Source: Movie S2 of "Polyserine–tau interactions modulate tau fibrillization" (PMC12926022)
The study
The authors use cultured cells and purified proteins to test whether polyserine domains interact with tau and whether they affect its aggregation. In cells, they fuse a 42-residue polyserine stretch to the stress granule protein G3BP1.

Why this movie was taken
It is the polyserine-fusion condition, paired with a movie of cells carrying mRuby-G3BP1 without polyserine. HEK293T tau biosensor cells express the fluorescently tagged (CFP/YFP) microtubule-binding domain of P301S tau (green) and stably express mRuby-G3BP1-polyserine42 (magenta). Nuclei are stained with Hoechst (blue). Cells were transfected with tau seeds (brain homogenate from Tg2541 mice) to induce tau aggregation and treated with 50 nM pateamine A, a translation inhibitor, to induce stress granules. Single merged panel; no separate seed channel, so white means overlapping colours. One image every 10 min for 16 h. The legend says imaging began immediately after seed transfection, but the methods place pateamine A and Hoechst addition 7 h after seeding, so the exact start is unsure. No clock or scale bar is visible.

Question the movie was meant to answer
When and where do tau aggregates appear in these cells, relative to the mRuby-labelled assemblies?

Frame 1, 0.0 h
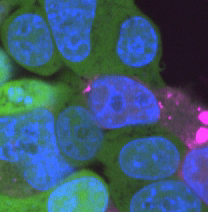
HEK293T biosensor cells keep their tau fragment, the aggregation-prone P301S microtubule-binding domain, mostly soluble until a misfolded seed reaches the cytosol and templates its conversion into amyloid-like aggregates. G3BP1 is normally a dispersed RNA-binding protein. Pateamine A disrupts the helicase eIF4A, stalling initiation, and the untranslated mRNA released lets G3BP1 condense into stress granules. Here G3BP1 carries polyserine, so the experiment asks whether tau aggregates arise at these assemblies or elsewhere.

At this point tau still looks soluble: it fills cytoplasm smoothly and reaches into nuclei, at levels that differ widely between cells, and no cell has a clear tau inclusion. mRuby-G3BP1-polyserine, by contrast, is already condensed in the cell at the open edge of the cluster, as small cytoplasmic puncta, an irregular body against the nucleus and two much larger rounded bodies nearby, possibly in the same cell. Assemblies therefore precede visible tau aggregation, though I cannot tell drug-induced stress granules from condensates driven by the fusion itself. Cytoplasmic tau is rather dim in this cell, and the large bodies carry little or no more tau signal than the cytoplasm around them. One tau-rich neighbour has clumped, compact DNA, probably a dying cell.

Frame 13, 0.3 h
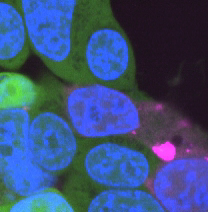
The polyserine-G3BP1 assemblies are probably coalescing, while tau stays soluble. The two large bodies come together into a lobed cluster within ten minutes, and by the next image only one compact, tapered body remains. That their lobes meet suggests they share one cytoplasm, as I suspected. Stress granules and other condensates often behave this way, because collision and fusion reduce surface area. The remaining body is not smoothly round, so its material may be viscous or only partly fluid. It also looks smaller than the cluster did, so a lobe may have left the focal plane, and fusion is not proven. The irregular body beside the nucleus vanished by the first image, through movement, focus or dissolution.

Tau still spreads smoothly through cytoplasm and nuclei, and no cell has a tau inclusion. The remaining body holds slightly more tau than the cytoplasm around it, with one faint brighter spot, and the tau-rich neighbour above shows a short, thin tau streak at 0.2 h that is gone ten minutes later. Both are too weak to call aggregates, so assembly remodelling precedes clear tau conversion here.

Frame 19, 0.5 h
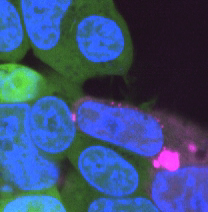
The cells are rearranging their contacts while tau stays mostly soluble. The tau-rich cell at the open edge detaches from the mRuby-positive cell within about ten minutes, leaving thin tau-filled threads across the gap, probably retraction fibres. The mRuby-positive nucleus shifts and lengthens, perhaps as its cell is pulled or flattened.

This movement carries the assemblies along and may bring others into focus: small G3BP1-polyserine puncta now line the nucleus, and a brighter one lies at the cell's far end, squeezed against a neighbour. They need not be newly formed. The large body now has a small lobe attached, either a docking punctum or a lobe that had left focus, so the earlier merging looks incomplete.

I see no clear tau aggregate at these assemblies. The detaching cell, which lacks visible mRuby, has a faint tau streak beside its nuclei. It could be tau on a microtubule bundle, a membrane fold or an early fibrillar aggregate; persistence and growth would favour the last.

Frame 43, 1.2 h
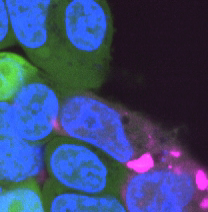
The G3BP1-polyserine assemblies keep exchanging material or at least contacts, and nearly all tau is still soluble. The small lobe on the large body separates within about ten minutes, then is no longer distinct ten minutes later. Other puncta touch the body's opposite side, then part from it. The body ends up drawn out in the narrow space between two nuclei. Such changes suit deformable, probably viscous material squeezed by its surroundings, but moving lobes in a single optical plane could look similar. Two more large bodies appear farther along the mRuby-positive region as the cells shift; most were probably outside the view before, so I would not count them as new condensation.

Inside the large body, tau shows faint brighter spots by 1.0 h and a short streak at 1.2 h. The body as a whole is only modestly tau-rich, so this is a hint of local concentration, not yet a distinct aggregate.

The retracting tau-rich cell spreads back and closes the gap, so its detachment was temporary. Its tau streak is seen again faintly at 0.8 h but not at 1.2 h, as a thin filament moving through focus, or a short-lived one, would be. A soft, slightly brighter tau patch now lies near its nuclei, too diffuse to call an inclusion.

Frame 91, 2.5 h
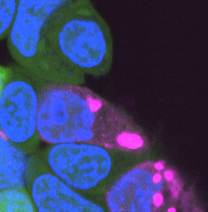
The mRuby-positive area resolves into two cells as they pull apart, and tau begins to concentrate inside a large G3BP1-polyserine body. In the upper, tapered cell, the large body contains faint tau streaks by 2.0 h, then strands with a distinct focus at 2.2 to 2.4 h, over twice as bright as the surrounding cytoplasm. The focus dims by 2.5 h, probably leaving the optical plane. A streak and focus within a body that was there first suit seeded tau starting to build inside the assembly, though fluorescence cannot show fibrils.

The same body meets a neighbouring body, separates, then becomes one compact oval by 2.5 h, while over the last 20 to 30 minutes scattered puncta give way to one bigger body against the nucleus. Repeated contact followed by smoothing suggests slow fusion of viscous condensates, though puncta may also have dissolved or left focus. The lower cell shows several separate rounded bodies without tau foci. The upper nucleus loses its tapered end and becomes indented, probably as tension on the cell changes.

The mRuby-negative neighbour above shows a short, bright tau streak at 1.7 h and a bright dot at 2.4 h, each absent ten minutes later. They could be small seeded aggregates passing through focus, or tau in moving vesicles. Its soft patches beside the nuclei stay diffuse.

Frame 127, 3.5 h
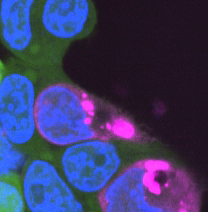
Tau is probably aggregating inside a G3BP1-polyserine assembly. In the upper mRuby-positive cell, the tau focus in the large body is back ten minutes after 2.5 h, becomes far brighter by 2.9 h and persists to 3.4 h, with a curved tau strand running along the body beside it. A compact, lasting spot with strands suits seeded conversion in a place that concentrates tau, but fluorescence alone cannot prove it is fibrillar. Both are gone at 3.5 h, when the body looks rounder and softer-edged, so they may have left focus; reappearance would settle this.

The same cell's perinuclear body breaks into several puncta, so my coarsening reading was too one-directional. In the lower cell, bodies gather into a curved cluster around a dark, vacuole-like compartment, perhaps pressed together by it.

mRuby-negative neighbours keep single soft tau patches beside their nuclei. These do not sharpen, and may be tau around the centrosome, where microtubules converge, rather than aggregates.

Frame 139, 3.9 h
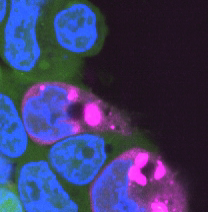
Vacuole-like compartments, which exclude tau, mRuby and Hoechst, are probably now deforming both the G3BP1-polyserine bodies and the nuclei. In the upper cell, one becomes prominent between the nucleus and the large body, and by 3.9 h the nucleus is deeply notched around it. The body moves nucleus-ward and becomes a compact oval. In the lower cell, the assembly bends into an arc around its vacuole within ten minutes, then appears as separate lobes ten minutes later. Such bending suits soft, viscous material, perhaps wetting the vacuole, although the separation could reflect a changing optical section. A small vacuole also lies beside an mRuby-negative nucleus, so these compartments do not require the fusion protein.

The white focus has not returned to the upper cell's large body, so early aggregation there is less secure. A lower-cell body entering view has a pale interior, another tentative site of tau overlap. Tau in mRuby-negative neighbours stays diffuse, with the soft perinuclear patch above unsharpened.

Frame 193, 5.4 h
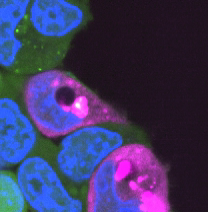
Tau is now probably aggregating inside the upper cell's large G3BP1-polyserine body. The white tau-mRuby overlap returns faintly at 4.1 h, is bright by 4.2 h and persists, growing by 5.4 h into a bright core with branching strands, so my 3.9 h doubt looks too strong. Growth within a body that existed first suits seeded tau accumulating in the assembly, but overlap alone cannot show that it is fibrillar or that polyserine caused it.

Tau also forms foci without visible mRuby assemblies. In the neighbour above, a pair of puncta at 4.1 h is followed by several by 4.9 h, and by 5.4 h sharp puncta lie beside the nucleus and along the cell edge. These may be small seeded aggregates, or tau in endolysosomes. The old soft perinuclear patch fades without sharpening, so it was probably not their precursor.

The upper cell's vacuole enlarges and rounds, pressing into the nucleus. The lower cell's bodies around its vacuole separate and regroup without tau foci, but a body at the limit of view shows a bright tau spot at 4.9 h, keeping a second site there possible.

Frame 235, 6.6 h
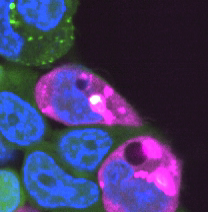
Tau is now most likely building a growing aggregate within the upper cell's G3BP1-polyserine body. The overlap stays modest until about 5.8 h, then brightens and expands into a compact mass by 6.6 h. It occupies the nucleus-facing end instead of mixing throughout, while the mRuby-rich remainder stretches and gains lobes. That contrast suggests a tau-rich solid growing in or on softer material, fed by soluble tau, though overlap cannot show fibrils.

A second site is emerging in the lower cell: as one large body moves into view, its interior is pale by about 5.8 h and nearly white in places afterwards, strengthening the tentative 3.9 h reading.

The mRuby-negative neighbour also accumulates brighter, more numerous tau puncta through its cytoplasm and beside its nucleus. Their increase favours seeded aggregates over tau in endolysosomes, without excluding the latter. Tau therefore does not need a visible mRuby assembly to form foci, but the assembly may concentrate growth at fewer, larger sites; differing seed or tau levels could also explain this.

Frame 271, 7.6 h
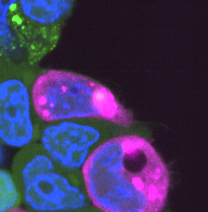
Tau aggregation is now advancing fastest in the mRuby-negative neighbour above. Its fine puncta multiply through the cytoplasm, while the foci beside its nucleus enlarge into two or three bright inclusions by 7.4 to 7.6 h. This steady increase makes seeded aggregates more likely than tau in endolysosomes. The large inclusions could grow by adding soluble tau, or by gathering small aggregates, perhaps through dynein transport toward the centrosome. They also weaken my suggestion that only mRuby assemblies support large sites.

In the upper mRuby-positive cell, the tau-rich mass keeps its compact form and its place at one end of the G3BP1-polyserine body until 7.4 h, even as the surrounding lobes rearrange, which fits a solid in softer material. Its dimming at 7.6 h, with a blurrier body, is probably a focus shift, not dissolution.

The lower cell's bright tau bar blurs and fades between 6.6 and 7.1 h as its bodies regroup. A sharp, bright structure vanishing so quickly has more likely left the optical plane than dissolved, so a second site there remains likely, though unconfirmed while hidden. One body caps the vacuole, consistent with wetting.

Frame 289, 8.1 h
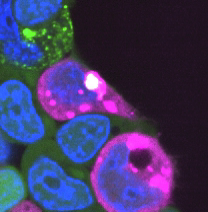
Tau aggregation is consolidating into one dense site within the upper cell's G3BP1-polyserine body. The tau-rich mass returns bright and sharply bounded by 7.7 h, supporting my view that its dimming was a focus shift, and it is somewhat larger by 8.1 h. Meanwhile the mRuby-rich remainder stretches along the nucleus and, by 8.1 h, a lobe parts from it toward the tapered tail. The tau mass stays compact through this, again as expected for a solid embedded in deformable material. The cell's smaller G3BP1-polyserine puncta show no clear tau, so an assembly alone is not enough; seed access or chance nucleation may decide which one converts.

In the mRuby-negative neighbour above, two juxtanuclear inclusions give way to one elongated inclusion at 8.1 h, through merging or one leaving focus. Its many cytoplasmic puncta persist, contrasting with the single large site below.

The lower cell's assemblies still cap and line its vacuole without visible tau overlap.

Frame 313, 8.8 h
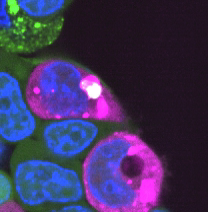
Tau in the upper mRuby-positive cell holds together as one dense mass while the G3BP1-polyserine around it rearranges. The mRuby-rich material trails toward the tail at 8.1 h, but by 8.3 h it caps the opposite side of the mass, and by 8.8 h tau occupies the tail-facing part. The body may have turned, or soft material may have flowed around a solid core; either fits my earlier picture, but the nucleus-facing position was not fixed. A smaller pale focus appears beside the mass from about 8.4 h and persists, perhaps a second growth site or a projection of the same aggregate entering focus.

The tail lobe stays separate and repeatedly changes shape near smaller puncta. One of these, between lobe and mass, carries a small tau focus at 8.4 h, and the lobe itself a faint one at 8.6 h. Material shed from the converted body may therefore take some tau with it, though neither signal is strong or lasting here.

The neighbour above rounds its edge and pulls away. Its juxtanuclear tau becomes a larger, lobed inclusion, and some cytoplasmic foci look bigger, consistent with growth or clustering. The lower cell's assemblies remain without clear tau overlap, and other neighbours keep smooth tau.

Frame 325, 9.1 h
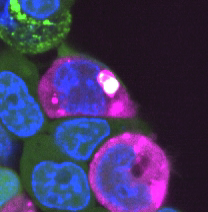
Tau is probably extending along the edge of the upper cell's G3BP1-polyserine body as well as thickening its main mass. The smaller focus beside the mass brightens, and by 9.1 h a faint pale rim seems to join the two around an mRuby-rich interior. This favours one connected aggregate over two independent sites, perhaps growing where the assembly meets tau-containing cytoplasm, though a single optical section could also cut a curved aggregate this way.

The tail lobe touches the tau-bearing body at 8.9 h, then parts by 9.1 h, leaving a small mRuby tip on the mass. No tau is clear in the lobe at 9.1 h, so the faint signal at 8.6 h has not built up there yet; the tau-rich solid stays put while softer material comes and goes.

In the neighbour above, juxtanuclear tau lengthens into a chain of inclusions curving around the nucleus, consistent with clustering there. The lower cell's round vacuole becomes two small, irregular dark spaces within ten minutes, through shrinkage, division or a focus change; its assemblies show no tau foci in this plane.

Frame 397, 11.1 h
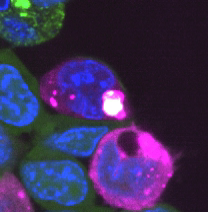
Tau is still being added to the aggregate in the upper cell's G3BP1-polyserine body. The dense mass grows by about a third in visible area, into a broad, angular block by 11.1 h, while the mRuby-rich material is left as a cap and a small lobe. Soluble tau in this cell's nucleus and cytoplasm falls steadily over the same period while unseeded neighbours barely change, so the aggregate is probably drawing on that pool. Dispersed mRuby also fades. Bleaching alone fits poorly, because the lower cell stays bright; recruitment into the body, reduced expression or a focus change could explain it.

The tail lobe shows faint tau by 9.3 h, touches the mass near 9.8 h, then carries a bright tau focus at 9.9 to 10.1 h and weaker tau in most later images. Because faint tau comes before this contact, tau may have been carried over earlier or built up locally. By 11.1 h the lobe abuts the mass.

In the lower cell, the vacuole is again one round compartment by 9.3 to 9.4 h, making a focus change likelier than lasting division. Small mRuby bodies lie within its outline from 9.6 to 10.1 h, either indenting it or crossing it in depth. Its assemblies gather into one long body beside it, where small tau foci appear at 10.6 h, renewing the evidence for a second site. Tau inclusions persist in the neighbour above.

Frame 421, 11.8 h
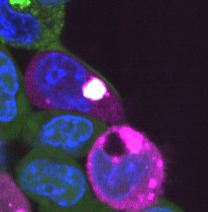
Tau aggregate now occupies nearly the whole G3BP1-polyserine body of the upper cell. The smaller tau focus in the mRuby-rich cap persists to 11.5 h, joins the main mass by 11.7 h, and by 11.8 h one compact block remains with only a thin mRuby rim and a small tip. This supports my reading of one connected aggregate, filling inward or rotating into the optical plane. Tau and mRuby still overlap inside, so the rim need not mean G3BP1 is being expelled.

The cell's smaller, tau-free puncta drop from several to one faint spot. Most lay across the nucleus from the body, so dissolution or focus loss is likelier than direct fusion.

Its nuclear tau signal has now lost about 70 percent of its starting value, while uninvolved neighbours lost little, and the decline is levelling off. Depletion into the aggregate explains this better than bleaching or the cell's somewhat dimmer start.

The lower cell's peripheral assemblies become fewer and larger, suggesting coarsening, and small tau foci persist in its large body beside the vacuole, so tau is probably collecting there too. The neighbour above keeps its juxtanuclear inclusion as it spreads back into contact.

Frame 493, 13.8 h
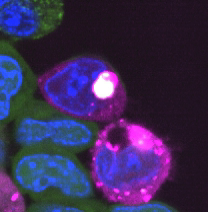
Growth of the tau aggregate in the upper cell has probably slowed or stopped: the dense mass stays compact and about the same size, indenting the nucleus. The mRuby-rich cap is prominent at 12.8 h, thin at 13.1 h, then clear again with a small pale focus by 13.8 h. My 11.8 h reading that tau filled nearly the whole body was therefore too strong; the aggregate probably turns through the optical section, or softer G3BP1-polyserine shifts around it. This cell's dispersed tau is now low and steady, so exhaustion of the soluble pool probably limits further growth.

The cell's tail retracts as it rounds and separates from the neighbour above. Its puncta reappear by 12.6 h, so focus loss, or renewed assembly, fits better than permanent dissolution.

In the lower cell, a cluster of tau foci is now present throughout in the large body beside the vacuole, varying in brightness with focus, and its nuclear tau is falling. Tau is therefore probably aggregating here too, as several foci instead of one compact mass. The cell gains many small assemblies by 13.8 h, against steady coarsening, and a few of these also carry tau. The neighbour above keeps its scattered tau puncta as its large inclusion moves out of view.

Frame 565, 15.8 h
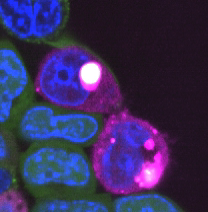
The tau aggregate and its G3BP1-polyserine cap in the upper cell probably turn as one body. The cap, carrying small pale tau foci, moves progressively around the dense mass: above it at 14.1 h, on the side away from the cell's tail by 15.2 h, and below it by 15.8 h. This stepwise path favours rotation over soft material flowing around a fixed core, perhaps driven by cytoskeletal forces or nuclear movement. The mass barely changes size, supporting a growth plateau.

The lower cell's second tau site strengthens. Bright foci fill much of its large body from 14.1 to 15.0 h, dim at 15.2 h, probably with focus, and by 15.5 h have become a larger, denser tau patch that remains at 15.8 h. Several small assemblies in this cell also carry tau foci. Nuclear tau keeps falling here, as it did in the upper cell while its aggregate grew. Body and vacuole shift together around the nucleus, and peripheral puncta become fewer.

The mRuby-negative neighbour's inclusion briefly returns to view at 14.1 h, so its earlier disappearance was not clearance. Other tau-rich neighbours stay diffuse, perhaps never successfully seeded.

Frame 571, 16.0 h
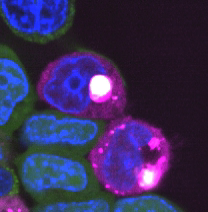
Tau is probably consolidating at the second site, inside the lower cell's large G3BP1-polyserine body. The overlap, earlier a cluster of foci, becomes brighter and more compact by 16.0 h, resembling the single dense mass of the upper cell. A focus shift could contribute, since several nuclei also change outline and the lower cell's peripheral puncta look more numerous.

The upper cell's aggregate stays dense and similar in size, with its mRuby-rich cap still below it, so growth remains on a plateau and any rotation has paused. A small punctum now lies near this body, possibly newly in focus. The neighbour above loses most of its thin cytoplasmic contact with this cell.

Across the movie, both mRuby-positive cells form assemblies before clear tau foci, and tau then builds mainly inside one large body in each, while most small puncta show none. Tau foci in an mRuby-negative neighbour show that visible assemblies are not required. The movie therefore supports preferential accumulation in large assemblies, but cannot isolate polyserine's contribution without the paired control.

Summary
Biosensor cells keep their P301S tau fragment soluble until a seed templates its conversion, and growth then draws on that soluble pool. G3BP1-polyserine condenses separately into mobile, deformable assemblies, already present at 0.0 h while tau is smooth. In the upper mRuby-positive cell, faint tau streaks appear inside one large assembly by 1.0 to 1.2 h, a distinct focus at 2.2 to 3.4 h (dim at 2.5 h), and, after a gap probably due to focus, lasting overlap from 4.2 h. It becomes a compact mass by 6.6 h and a dense block by 11.1 h, then changes little in size from about 12.5 h. This cell's nuclear tau falls about 70 percent, mostly between 6 and 11 h, then levels off, so the soluble pool probably limits growth. mRuby-rich material persists as a cap, probably softer than the tau mass. The lower mRuby-positive cell has a bright tau bar in a large body at 5.7 to 6.6 h, loses it from view, shows foci from 10.6 h that become a lasting cluster by about 12 h, and has a dense patch by 16.0 h. An mRuby-negative neighbour shows brief tau streaks or dots from 1.7 h, puncta from 4.1 h and juxtanuclear inclusions by 7.6 h. Several other neighbours keep diffuse tau throughout.

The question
The movie answers partly. In both well-followed mRuby-positive cells, the main tau aggregate builds inside a large assembly: in the upper cell from 2.2 to 2.4 h, lasting from 4.2 h (dense at 11.1 h), and in the lower from 5.7 h, lasting from about 12 h (16.0 h). The 0.0 h frame shows upper-cell assemblies before clear tau foci; the lower cell's tau-bearing body was out of view early, so order there is less sure. Most small puncta show no tau, though a few in the lower cell and a tail lobe in the upper cell do. The mRuby-negative neighbour forms scattered foci and inclusions (7.6 h), so visible assemblies are not required. Overlap does not prove fibrils, one optical plane makes foci come and go, and two cells are few. In the paired movie without polyserine, the followed cell's tau starts as threads beside a G3BP1 assembly near 7 h, and its mass grows mostly next to it with partial overlap. Earlier work also found tau aggregates forming largely independently of ordinary G3BP1 granules (PMC9934293). This contrast suggests polyserine promotes tau growth inside the assembly, but one cell per movie cannot establish it.

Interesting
1. Seeded cells lose nuclear tau. The upper cell's nuclear signal falls by about 70 percent, the lower cell's falls from about 8 h to the end, and in the neighbour above the nucleus beside the inclusions dims from 5 to 9 h. Unseeded neighbours barely change. Aggregates may drain a pool that exchanges with the nucleus. Fairly high confidence in the loss, moderate in its cause; separate-channel quantification and nuclear photobleaching would test it.

2. Aggregate architecture differs: one compact mass in the upper mRuby-positive cell, clustered foci that later merge into a dense patch in the lower, and many puncta plus inclusions in the mRuby-negative neighbour. Assemblies could confine growth, or seed dose and tau level could set the pattern. Low confidence from so few cells; count foci per cell at matched tau levels and seed dose, with and without polyserine.

3. G3BP1-polyserine caps and bends around a vacuole-like compartment in the lower cell (7.6, 11.1 h). It may wet the membrane, or simply be squeezed there. Contact is fairly clear, its cause is not; membrane and lysosomal markers with three-dimensional imaging, plus mRuby-G3BP1 controls, would distinguish these.

